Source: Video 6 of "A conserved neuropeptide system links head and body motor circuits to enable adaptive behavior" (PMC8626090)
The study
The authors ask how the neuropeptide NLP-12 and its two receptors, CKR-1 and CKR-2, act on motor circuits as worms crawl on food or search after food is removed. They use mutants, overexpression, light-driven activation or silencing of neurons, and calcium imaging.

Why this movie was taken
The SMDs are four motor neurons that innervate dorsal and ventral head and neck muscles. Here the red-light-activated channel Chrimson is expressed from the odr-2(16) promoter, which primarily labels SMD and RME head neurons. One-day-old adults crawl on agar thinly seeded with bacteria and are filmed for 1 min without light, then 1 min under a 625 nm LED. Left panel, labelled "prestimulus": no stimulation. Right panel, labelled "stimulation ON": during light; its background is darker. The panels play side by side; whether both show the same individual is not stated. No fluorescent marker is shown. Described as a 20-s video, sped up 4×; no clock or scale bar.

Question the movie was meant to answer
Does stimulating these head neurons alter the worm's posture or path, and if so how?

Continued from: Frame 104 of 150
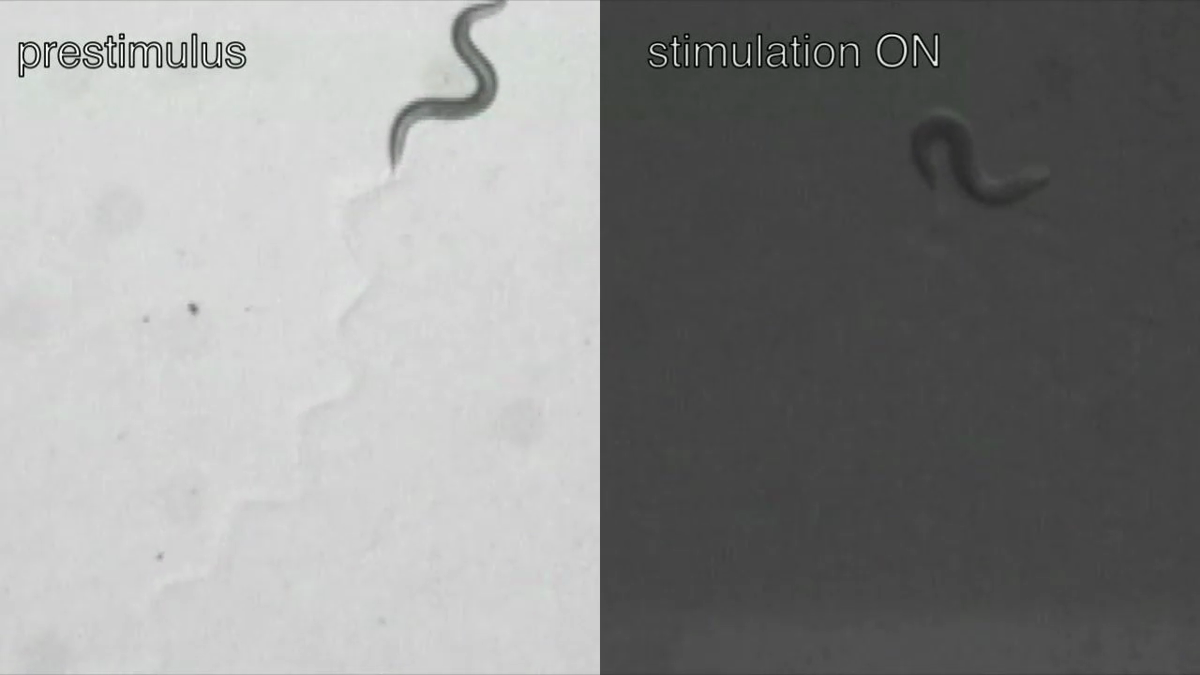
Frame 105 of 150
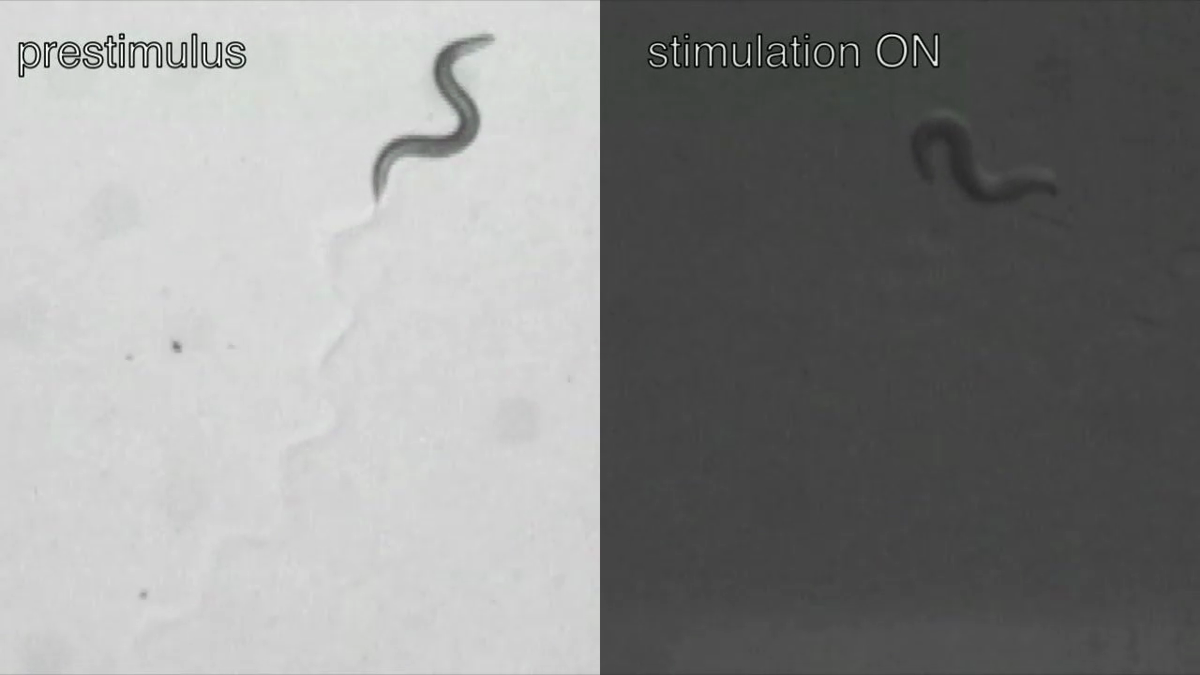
The stimulated worm starts to relax its counterbend from the head tip. In about half a second, its nose swings by roughly half a body width from curving up out of the counterbend to pointing slightly back toward the coil side, while the hairpin and the bend behind the neck barely change. The most anterior muscles therefore switch sides before the neck does. This could be the start of the next half-cycle or a brief foraging flick, which other work links partly to RMD motor neurons. Either way, Chrimson-driven SMD and RME activity still leaves the head tip free to move quickly.

The unlit worm hardly changes posture: its head stays bent over in front of an open wave. Its apparent backward jump is the field of view shifting, since the debris and old track move with it; measured against them, the worm advances only slightly. Half a second is too short to compare the two worms' paths.

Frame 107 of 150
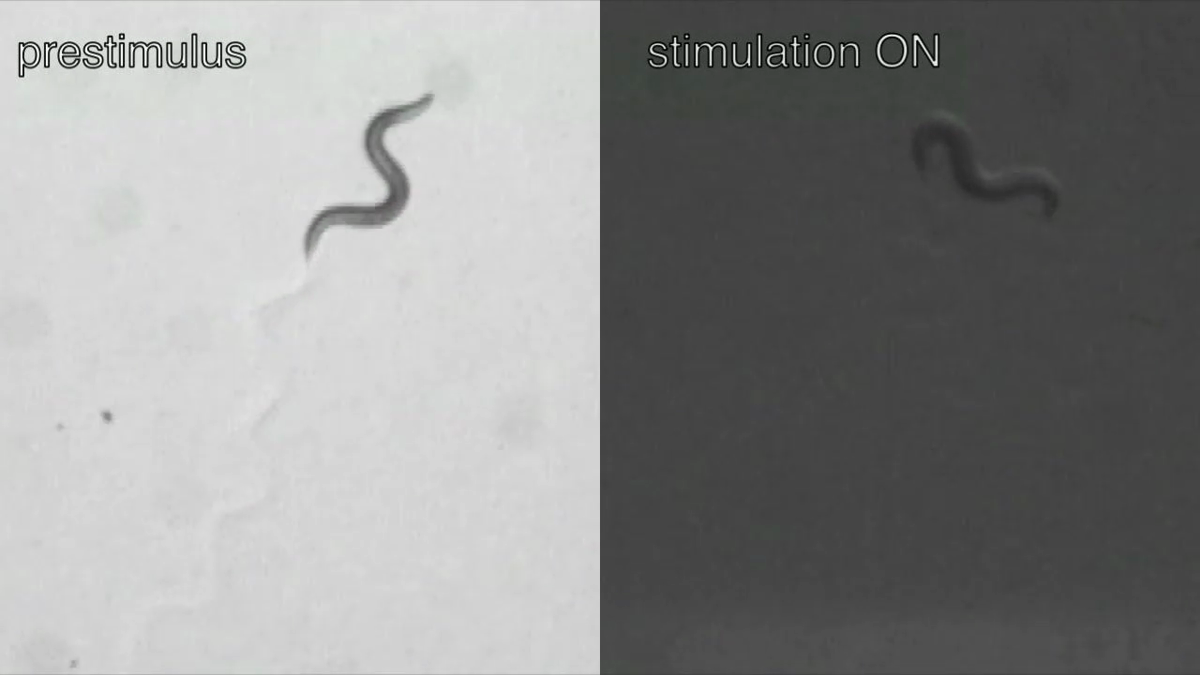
The stimulated worm commits to the next half-cycle: within about a second, the muscles on the coil side of its head and neck contract and the nose hooks from nearly straight ahead to roughly a right angle. The bend deepens through the interval and now includes tissue behind the nose, so the switch I noted at the head tip was probably the start of a real bend, not just a foraging flick. The counterbend behind it flattens slightly, while the rear hairpin barely moves and the tail is drawn in only a little. Head bending is therefore running ahead of forward progress. This fits Chrimson-driven SMDs adding to whichever side the rhythm has just selected, although RMD or other head motor neurons could contribute to the fast onset.

Measured against the debris, the unlit worm slides forward by roughly half a body width to one body width. Its nose lifts only slightly out of its bend, and the open wave behind is almost unchanged.

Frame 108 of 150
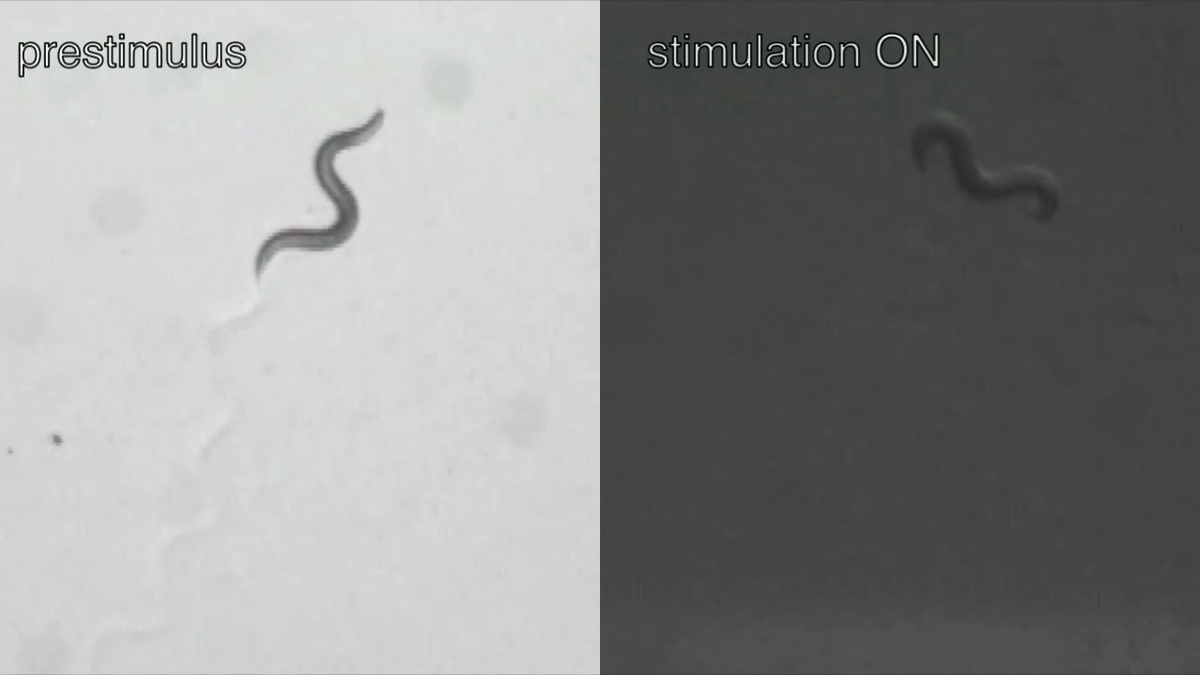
The stimulated worm deepens the head bend it has just begun. In about half a second, the muscles on the coil side draw the nose inward by nearly half a body width, so the tip passes a right angle and starts to point back toward the body. The counterbend behind the neck and the rear hairpin stay almost in place, so this is mainly contraction of head and neck muscle, with little forward travel. The bend has kept growing since the nose first switched sides, which further weakens the foraging-flick reading and fits Chrimson-driven SMDs adding to the side the rhythm has selected. It is again the coil side, so a standing turning bias remains possible.

The unlit worm's large apparent shift is movement of the field of view; relative to the debris it advances only a fraction of a body width. Its nose tip lifts a little further, probably starting a counterbend, over an unchanged open wave.

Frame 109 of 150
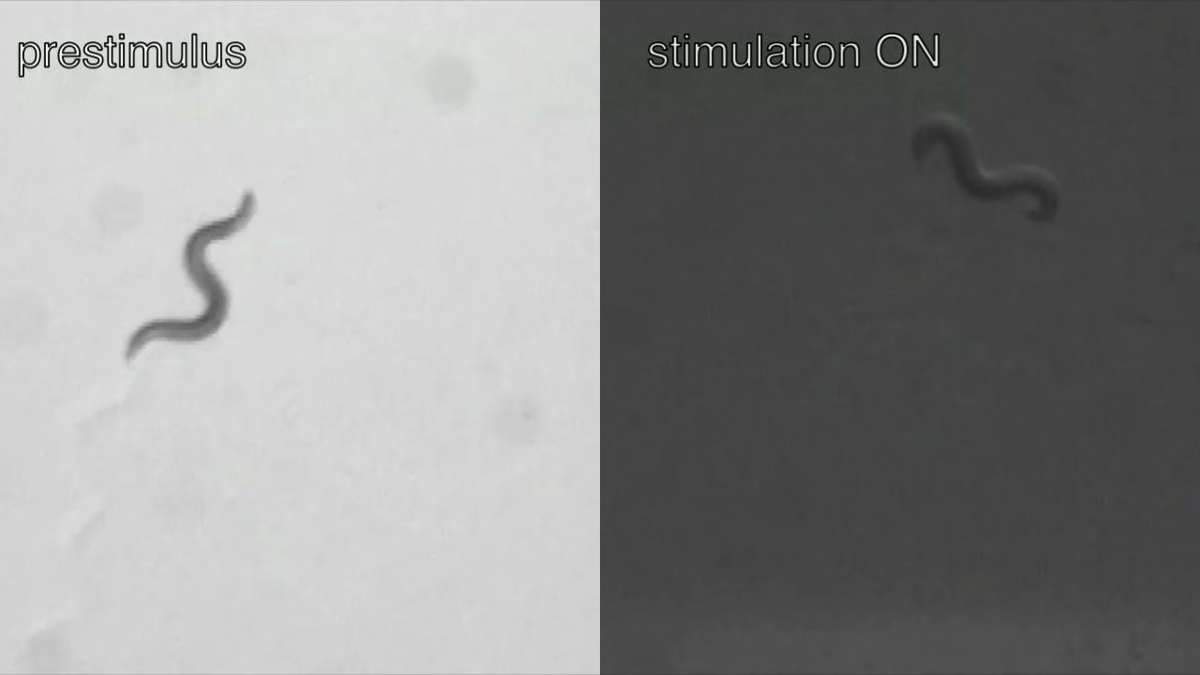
The stimulated worm keeps contracting the coil-side muscles of its head and neck. In about half a second, its nose curls inward a little further, by a fraction of a body width, and now points back beneath the neck as a tight hook. The counterbend and rear hairpin barely change, so the head is still bending faster than the body slides forward. Unbroken deepening since the nose switched sides fits sustained neck drive, with Chrimson-activated SMDs probably reinforcing the side already active. Simultaneous RME activation has not stopped it, although this mixed stimulation cannot isolate either class's contribution.

The unlit worm's nose tip turns further out of its previous bend, supporting the start of a counterbend, while the open wave behind holds its shape. Most of its displacement is the field of view moving; relative to the agar its tail slides forward by about a quarter of a body width, its usual slow pace. Both worms are thus travelling little in this half-second, but the stimulated one bends its head far more sharply.

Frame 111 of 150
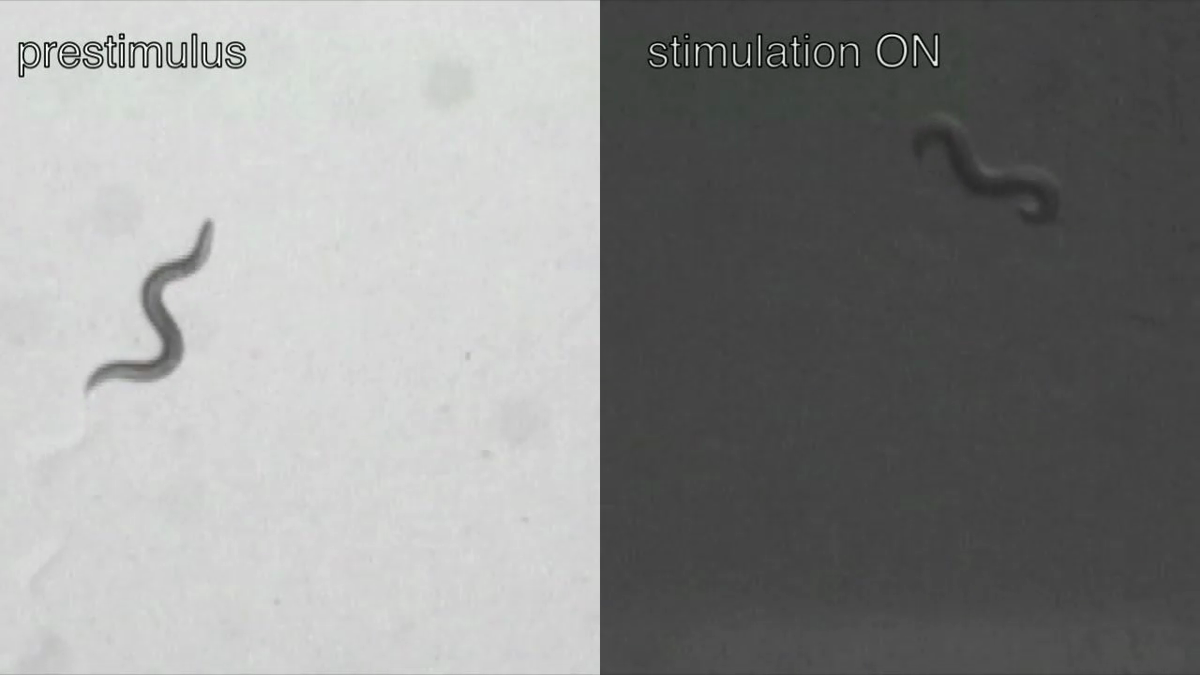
The stimulated worm carries its coil-side head bend into a nearly closed hook. Over about a second, the nose slides back under the neck and its tip begins to turn up toward the body, while the counterbend just behind flattens slightly. The rear hairpin and tail barely move, so head and neck contraction still outpaces forward travel. The bend has now deepened for over 2 s without reversing, which makes a foraging flick unlikely and fits Chrimson-activated SMDs prolonging whichever side is active. The recurring coil-side bias is still unexplained.

The unlit worm's counterbend spreads from its nose tip into the head: a longer stretch of the head now swings to the new side, confirming the half-cycle that I saw starting. Most of its displacement is the field of view moving; measured against its own groove, it slides forward by about half a body width, keeping its wave open. Its head switches sides smoothly, with far less curvature than under light.

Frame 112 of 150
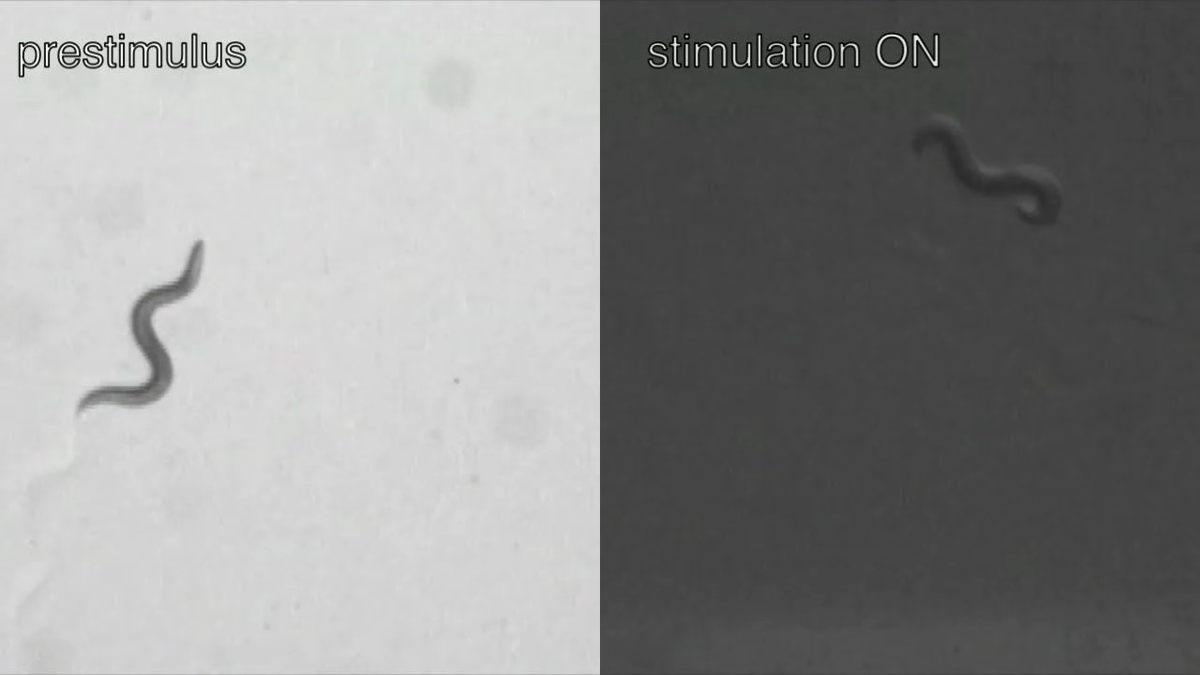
The stimulated worm holds its nearly closed, coil-side head hook. Over about half a second the nose stays tucked under the neck, the counterbend and rear hairpin keep their places, and the tail is drawn in barely, if at all. The rapid deepening of the last few seconds has therefore slowed or paused, probably because the coil-side head and neck muscles are near their maximum shortening or the nose is up against the body. Chrimson-activated SMDs could be sustaining this contraction, but the opposite side has not yet visibly taken over, so the switch to the next half-cycle is still pending.

The unlit worm keeps its new head bend and open wave almost unchanged. Most of its apparent shift is the field of view moving; relative to the debris, its head and tail both slide forward by only a small fraction of a body width, consistent with slow forward crawling. The interval adds no new evidence on path.

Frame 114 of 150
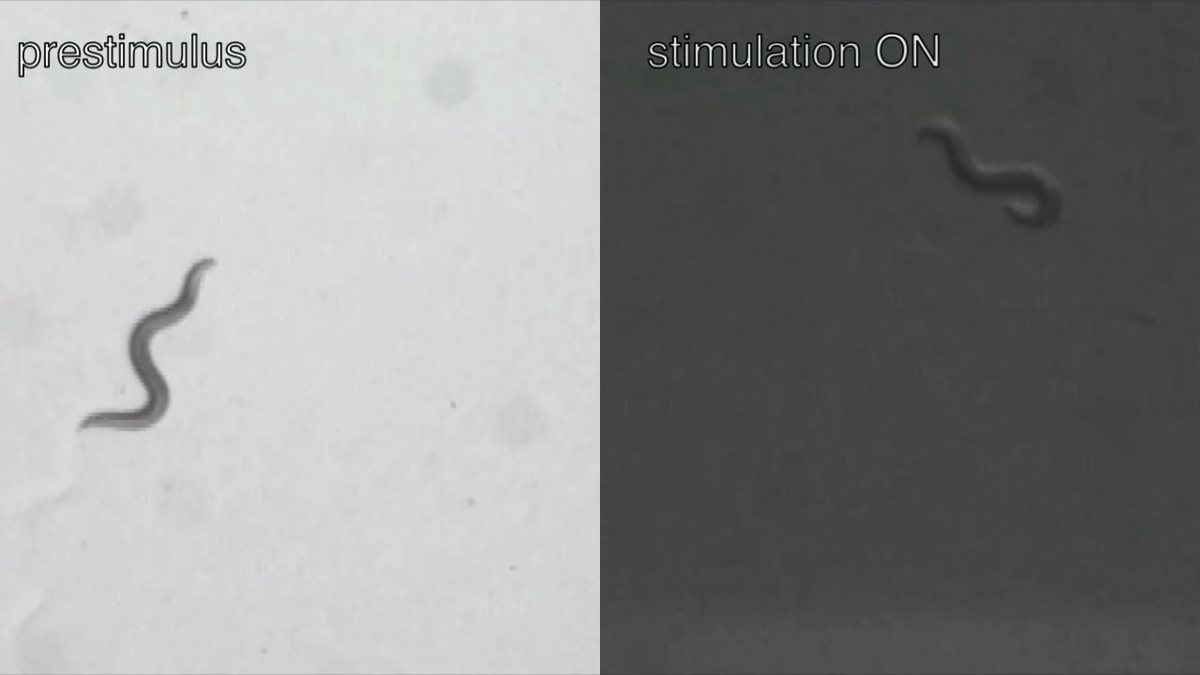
The stimulated worm is sliding forward again, so the pause in its head bend was brief. Over about a second its nose advances by roughly half a body width, from tucked under the neck to pointing back below the midbody, and the tight hook opens into a slightly longer, rounder curve. Meanwhile the tail is drawn in around the rear bend. The head is easing its curl but has not counterbent: coil-side neck contraction persists while the body moves into the bend. Chrimson-driven SMDs may be prolonging that contraction, while forward drive carries the worm round a sharp change of heading. Sustained curvature and locomotion can therefore coexist under light.

The unlit worm's nose tip flicks away from its recent head counterbend, progressively over the same second. This may be the next half-cycle or a foraging movement. Relative to the debris, its tail advances about half a body width along an open wave, so it keeps a more onward heading at a comparable pace.

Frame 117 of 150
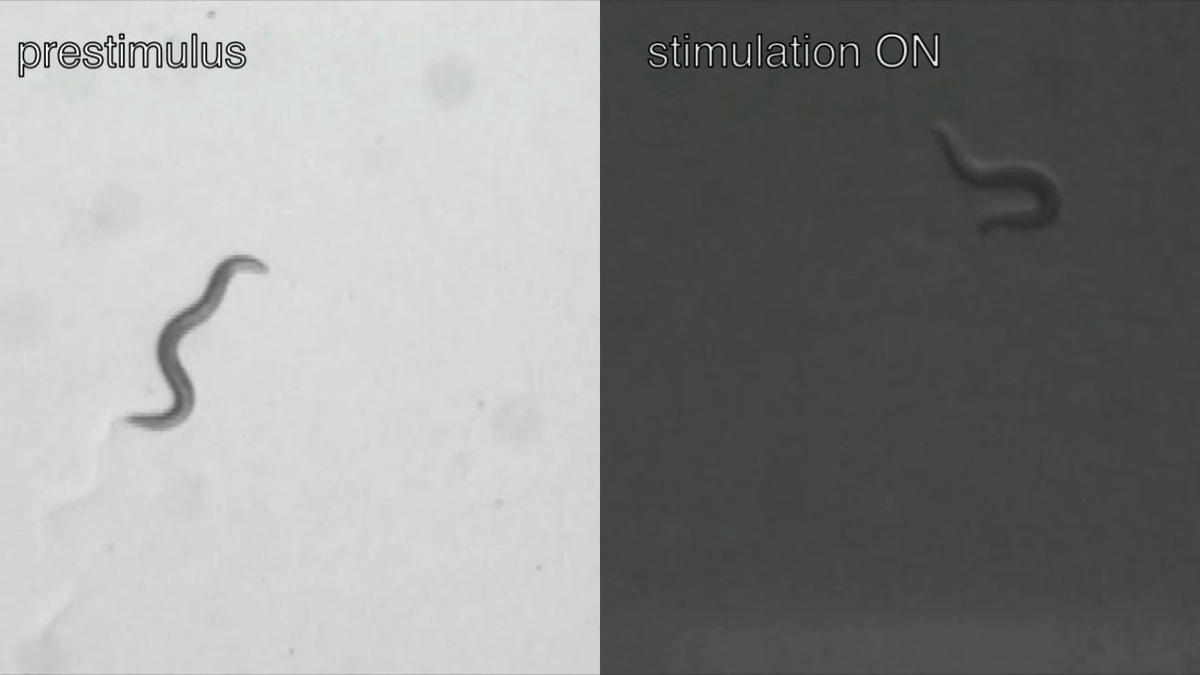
The stimulated worm slides forward into its coil-side bend and begins to release the head. Over about 1.6 s the nose advances about a body width and uncurls, first straightening alongside the midbody and then tipping slightly outward. This is probably the opposing head muscles starting a counterbend, although a brief foraging movement could look the same. The neck bend behind stays deep, so the body again forms a hairpin with the head running back almost antiparallel. Meanwhile the tail is drawn out of the last rear bend. Chrimson-driven SMD activity may prolong this neck bend, but it evidently does not stop the head tip from switching sides.

The unlit worm deepens the bend its nose had just begun, fastest at the end, until the head arches roughly at right angles to the neck. My earlier alternative of a foraging flick is now less likely than a new half-cycle. Relative to debris, its tail advances slightly less than a body width, much like the stimulated worm's, but along an open wave.

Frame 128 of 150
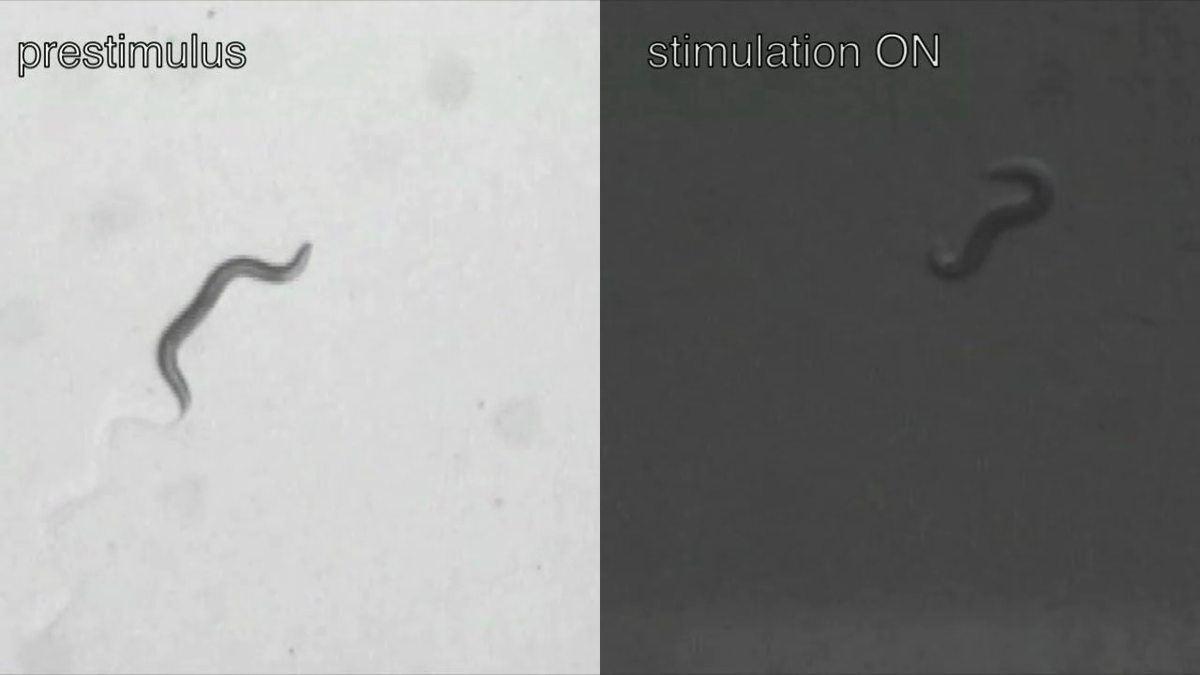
The stimulated worm completes its head counterbend and then switches back into another deep bend on the coil side. Over about 3 s the opposing neck muscles swing the head away from the rear half of the hairpin, so last interval's outward tip was the start of a counterbend, not a brief flick. In the next 2-3 s the nose reverses and hooks until it points back alongside the neck. The intervening counterbend is shallower, which again supports a lopsided rhythm: Chrimson-driven SMDs may reinforce an existing turning bias, but whether the favoured side is dorsal or ventral cannot be seen. The tail is drawn toward the old hairpin, so forward crawling continues.

Without light, the head bend advances, straightens and becomes a moderate counterbend, while the rear bend flattens as the tail leaves it. The unlit worm slides nearly a quarter of a body length and the stimulated worm about a third, so light accompanies deeper turning without loss of the ability to alternate or crawl.

